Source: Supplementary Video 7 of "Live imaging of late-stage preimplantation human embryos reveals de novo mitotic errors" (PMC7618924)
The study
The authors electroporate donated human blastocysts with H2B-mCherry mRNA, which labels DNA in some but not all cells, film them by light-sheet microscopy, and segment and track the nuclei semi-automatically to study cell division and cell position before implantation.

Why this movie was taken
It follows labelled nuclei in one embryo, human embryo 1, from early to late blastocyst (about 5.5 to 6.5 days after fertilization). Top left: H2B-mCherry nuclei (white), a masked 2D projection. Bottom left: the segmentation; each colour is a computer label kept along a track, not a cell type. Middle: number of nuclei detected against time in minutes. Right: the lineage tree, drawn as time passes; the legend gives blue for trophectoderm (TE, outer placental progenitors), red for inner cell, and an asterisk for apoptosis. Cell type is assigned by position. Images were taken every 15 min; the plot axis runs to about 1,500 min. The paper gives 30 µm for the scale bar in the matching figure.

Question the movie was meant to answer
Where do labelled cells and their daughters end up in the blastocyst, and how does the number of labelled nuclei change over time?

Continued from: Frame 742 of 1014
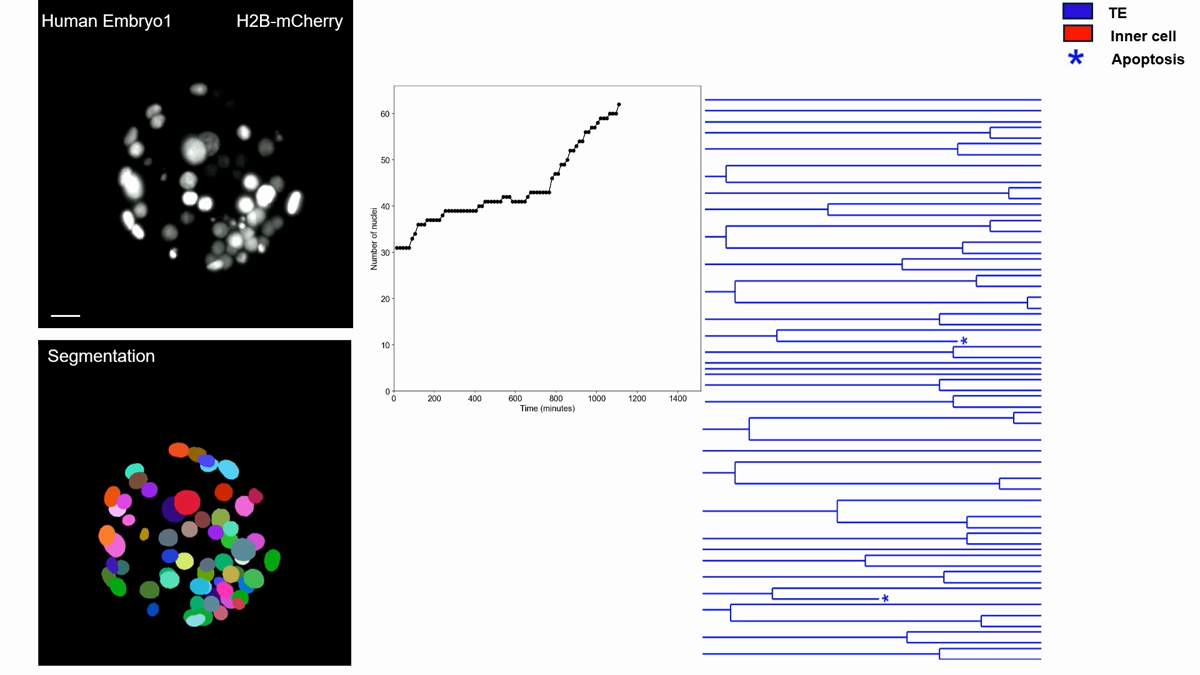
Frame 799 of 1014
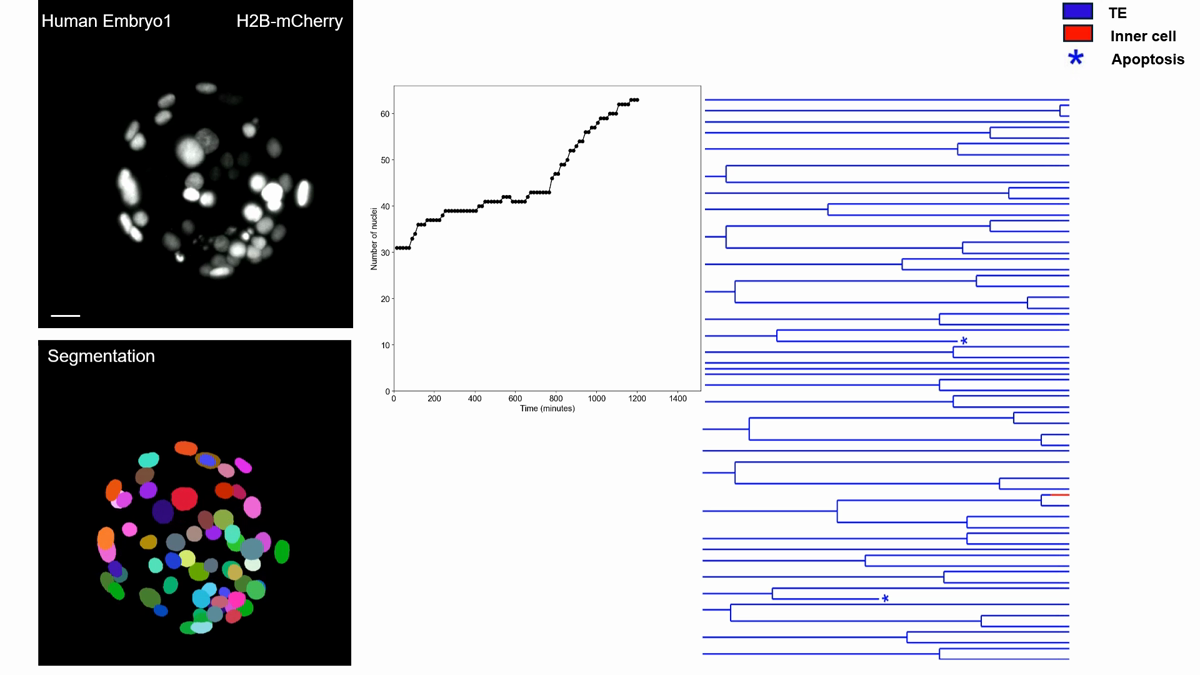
A labelled trophectoderm lineage contributes its first inner cell, and its nucleus can be seen moving in. The two divisions near 1,110 min are now drawn, and one splits its daughters. Its mother bulged at the outer edge of the crowded cells, where the authors' arrow points just after the split. One daughter stays near the edge. The other still juts outward at 1,125 min, then shifts about 17 µm inward by 1,140 min, when its branch is reassigned as inner. A late move by a daughter born outside fits better than late scoring of a cell born inside. What drives it, lost outer attachment or squeezing by neighbours, cannot be told here, and position alone does not show inner-cell fate.

The parent's drawn 11 h cycle is unreliable, because it starts from the doubtful 450 min branch; this nucleus probably belonged to a dim neighbour not seen to divide before. The other division followed a cycle of about 16 h.

Near 1,170 min a founder divides, raising the count to 63 and leaving seven recorded as undivided. Its daughters are segmented apart along the ring, both outer, although their signal is now very faint. The ring widens gradually by about 5 to 6%, consistent with cavity inflation. No new death is marked.

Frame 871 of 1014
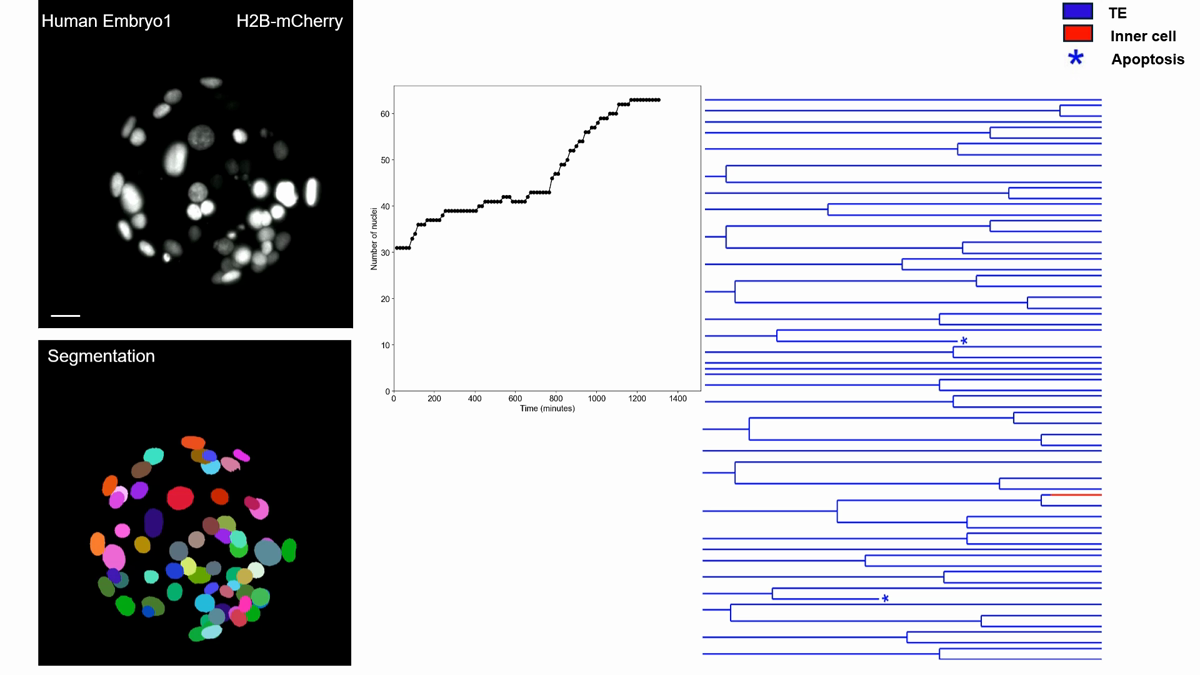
The trophectoderm stops dividing for a while but keeps spreading. The count stays at 63 from about 1,170 to 1,305 min with no new birth or death drawn, so this is another true lull. It fits the timing of the waves: cells born in the 780 to 1,020 min burst are at most about 9 h old, and most measured cycles here last 13 to 16 h. Cycles vary, though: two sisters born near 90 min remain undivided after more than 20 h. Overall doubling is now about 21 h.

The nuclei spread by roughly 7% along both axes, and two overlapping outer nuclei come apart while the cell count holds. One large nucleus also becomes more oval. Such even growth is hard to explain by rotation and favours fluid pumping that inflates the cavity and stretches the epithelium, although no cavity marker confirms it.

The single inner daughter keeps its assignment for this whole interval, so its earlier reassignment was not a one-frame fluctuation. No other labelled cell joins it.

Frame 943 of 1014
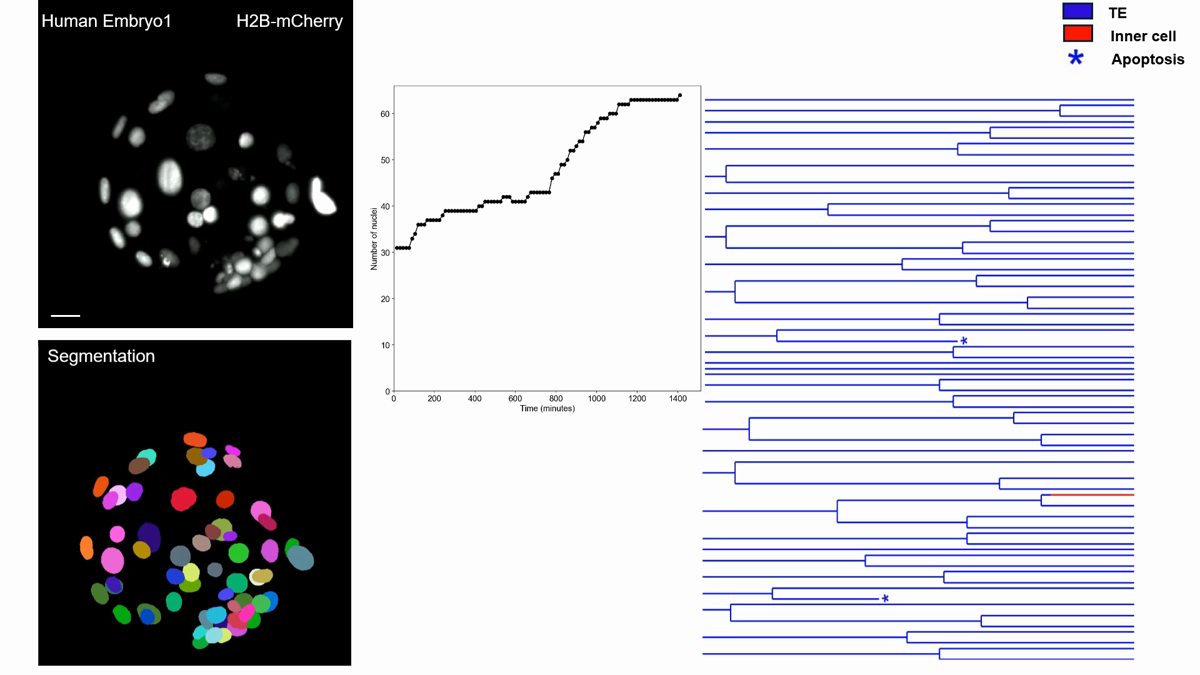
The trophectoderm ends a lull of almost four hours with one new nucleus. The count stays at 63 until about 1,395 min, then reaches 64 near 1,410 min, more than double the starting 31. The tree does not yet show this birth, so I cannot name the parent, its cycle length or the daughters' positions. With no new death marked, the pause again reflects scarce mitoses, and overall doubling slows to about 22 to 23 h.

Until 1,395 min the nuclei keep spreading evenly, by about 5 to 6% along both axes, as cavity inflation would do. The last step then adds a further 6 to 7% along one axis only, mostly because one heavily labelled outer cell shifts outward by more than 10 µm, so that jump is local. The crowded cells now form a flatter crescent at the embryo's edge, as pressure against that wall might produce.

From about 1,395 min a round nucleus there turns granular and new specks appear. They could be fragmented DNA, but fragments at another outer nucleus persist without a recorded death, so fragments alone do not establish apoptosis. The single inner daughter remains inside.

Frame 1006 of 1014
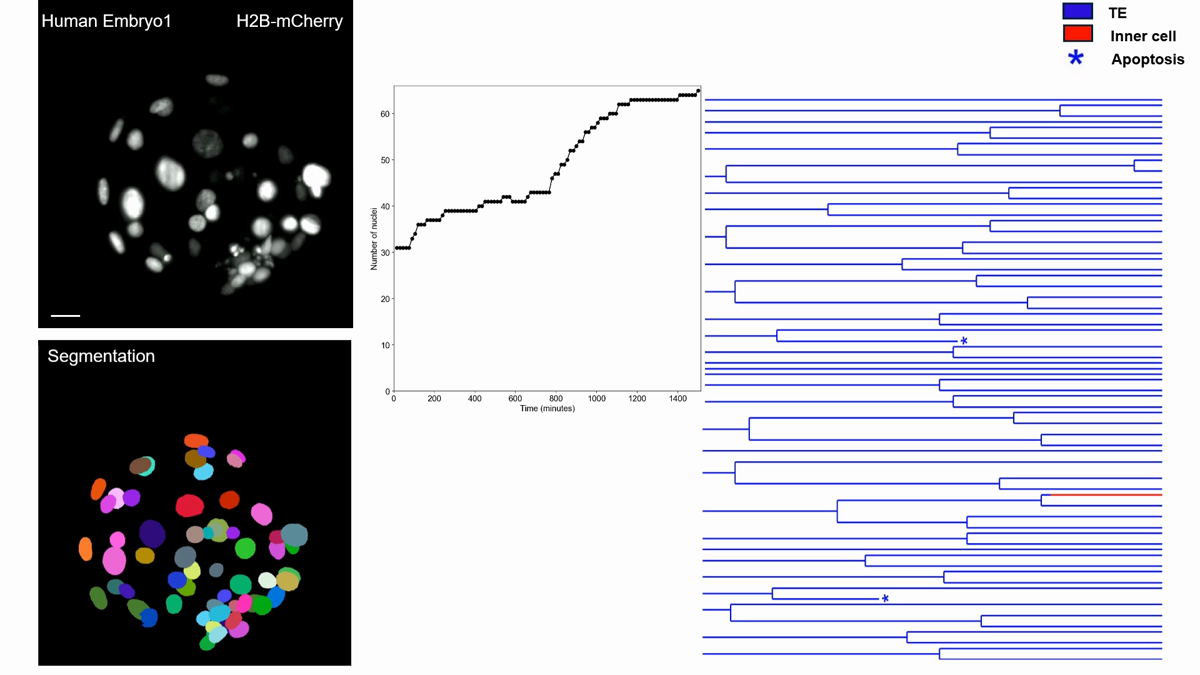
The trophectoderm resumes dividing slowly, and its slow cyclers are now contributing. The birth near 1,410 min belongs to one of the two overdue sisters born near 90 min: it divided after about 22 h, while its sister remains undivided after about 23.5 h. Both new daughters are assigned outer. The count holds at 64, then reaches 65 near 1,500 min. A dim nucleus facing the viewer stays granular, with condensed chromatin, from about 1,410 to 1,485 min, then gives way to a small compact nucleus and a fainter partner. It is probably this division, after a mitosis held up for over an hour, although the tree does not show it yet.

One heavily labelled outer cell moves outward by about 30 µm by 1,455 to 1,470 min and is back by 1,500 min. The elongated nucleus beside it barely moves, so this is not the whole wall swelling. Another neighbour also shifts outward by about 25 to 30 µm and stays there. A few cells herniating is a known first sign of hatching (PMC8933899), but no zona is visible here, so that reading is a guess.

Bright fragments multiply within the crowded cells, where more nuclei turn granular, suggesting that a cell there is dying, but no third apoptosis is marked. The single inner daughter remains the only labelled cell assigned inside.

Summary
The trophectoderm, the blastocyst's outer epithelium, is known to pump fluid inward while its cells divide. Here, labelled nuclei rose from 31 to 65 in about 25 h. Six divisions between about 90 and 165 min were followed by slow growth, reaching 43 nuclei by 675 min. From about 780 to 1,020 min, 17 divisions mixed late founders with returning early daughters and raised the count to 59. Most second cycles lasted 13 to 16 h, so the returning daughters fit a first wave coming round again, blurred by variable timing. Growth then slowed: 63 by 1,170 min, a lull of almost four hours, and 65 near 1,500 min. Two outer cells were marked apoptotic, near 590 and 855 min, and two more outer daughters, born near 945 and 1,170 min, are marked in the very last frame. Meanwhile the nuclei spread from about 130 to 230 µm, forming a ring around a dark interior. The spread was interrupted by a contraction of 8 to 10% along both axes near 780 to 825 min, during the mitotic burst; late on, one outer cell made a brief local excursion. Cavity inflation probably stretched the epithelium, though no cavity marker shows it.

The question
Labelled founders and nearly all their daughters stay outer. Of 64 branches drawn to the end, 63 are trophectoderm, two of them marked apoptotic in the final frame, and one is inner. That cell was born at the outer edge near 1,110 min, moved about 17 µm inward by 1,140 min, when it was reassigned, and stayed inside (frames 749, 759 and 1006). The count roughly doubles in steps: 36 births minus the first two deaths explain the rise (frames 385, 658 and 1006), although the last birth is never drawn and the final two deaths do not lower the count. The movie answers the counting part clearly for labelled cells. It answers the destination part only partly: every founder was scored outer, unlabelled cells are invisible, it is one embryo, at least one branch point looks misassigned, and position does not prove fate.

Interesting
1. The division near 240 min gave a compact body, later marked apoptotic, and a cluster of small bodies instead of two round nuclei. With the 255 min division it gave four daughters: two died and neither survivor divided again in about 21 h, whereas nine of twelve first-wave daughters did. Chromosome missegregation could harm both sisters, but the 255 min pair began with normal-looking nuclei. Confidence is moderate that the first division was abnormal and low for the link. Test: score mitotic errors in more embryos, then sequence tracked sisters.

2. The inner cell came from a mother bulging at the edge of the crowded cells and moved in within about 30 min of birth. The lineage's drawn cycles of about 7 and 11 h are probably false: at 450 min the bright nucleus drawn as dividing did not change, and its dim daughter matches a neighbour already present. Crowding, not fast cycling, may favour leaving the epithelium. Test: recheck the tracks in 3D, and film with membrane and polarity markers, then stain for GATA3 and NANOG.

3. Bright fragments gather among the crowded cells in two episodes. The first follows the second recorded death, from about 930 min, and peaks near 1,110 min (frame 742); the second starts near 1,395 min (frames 943 and 1006). Dying labelled or untracked cells, micronuclei or engulfed debris could explain them. I am confident of the two episodes, not of their origin. Test: trace the fragments back in 3D and stain for cleaved caspase-3, lamin B1 and cell membranes.

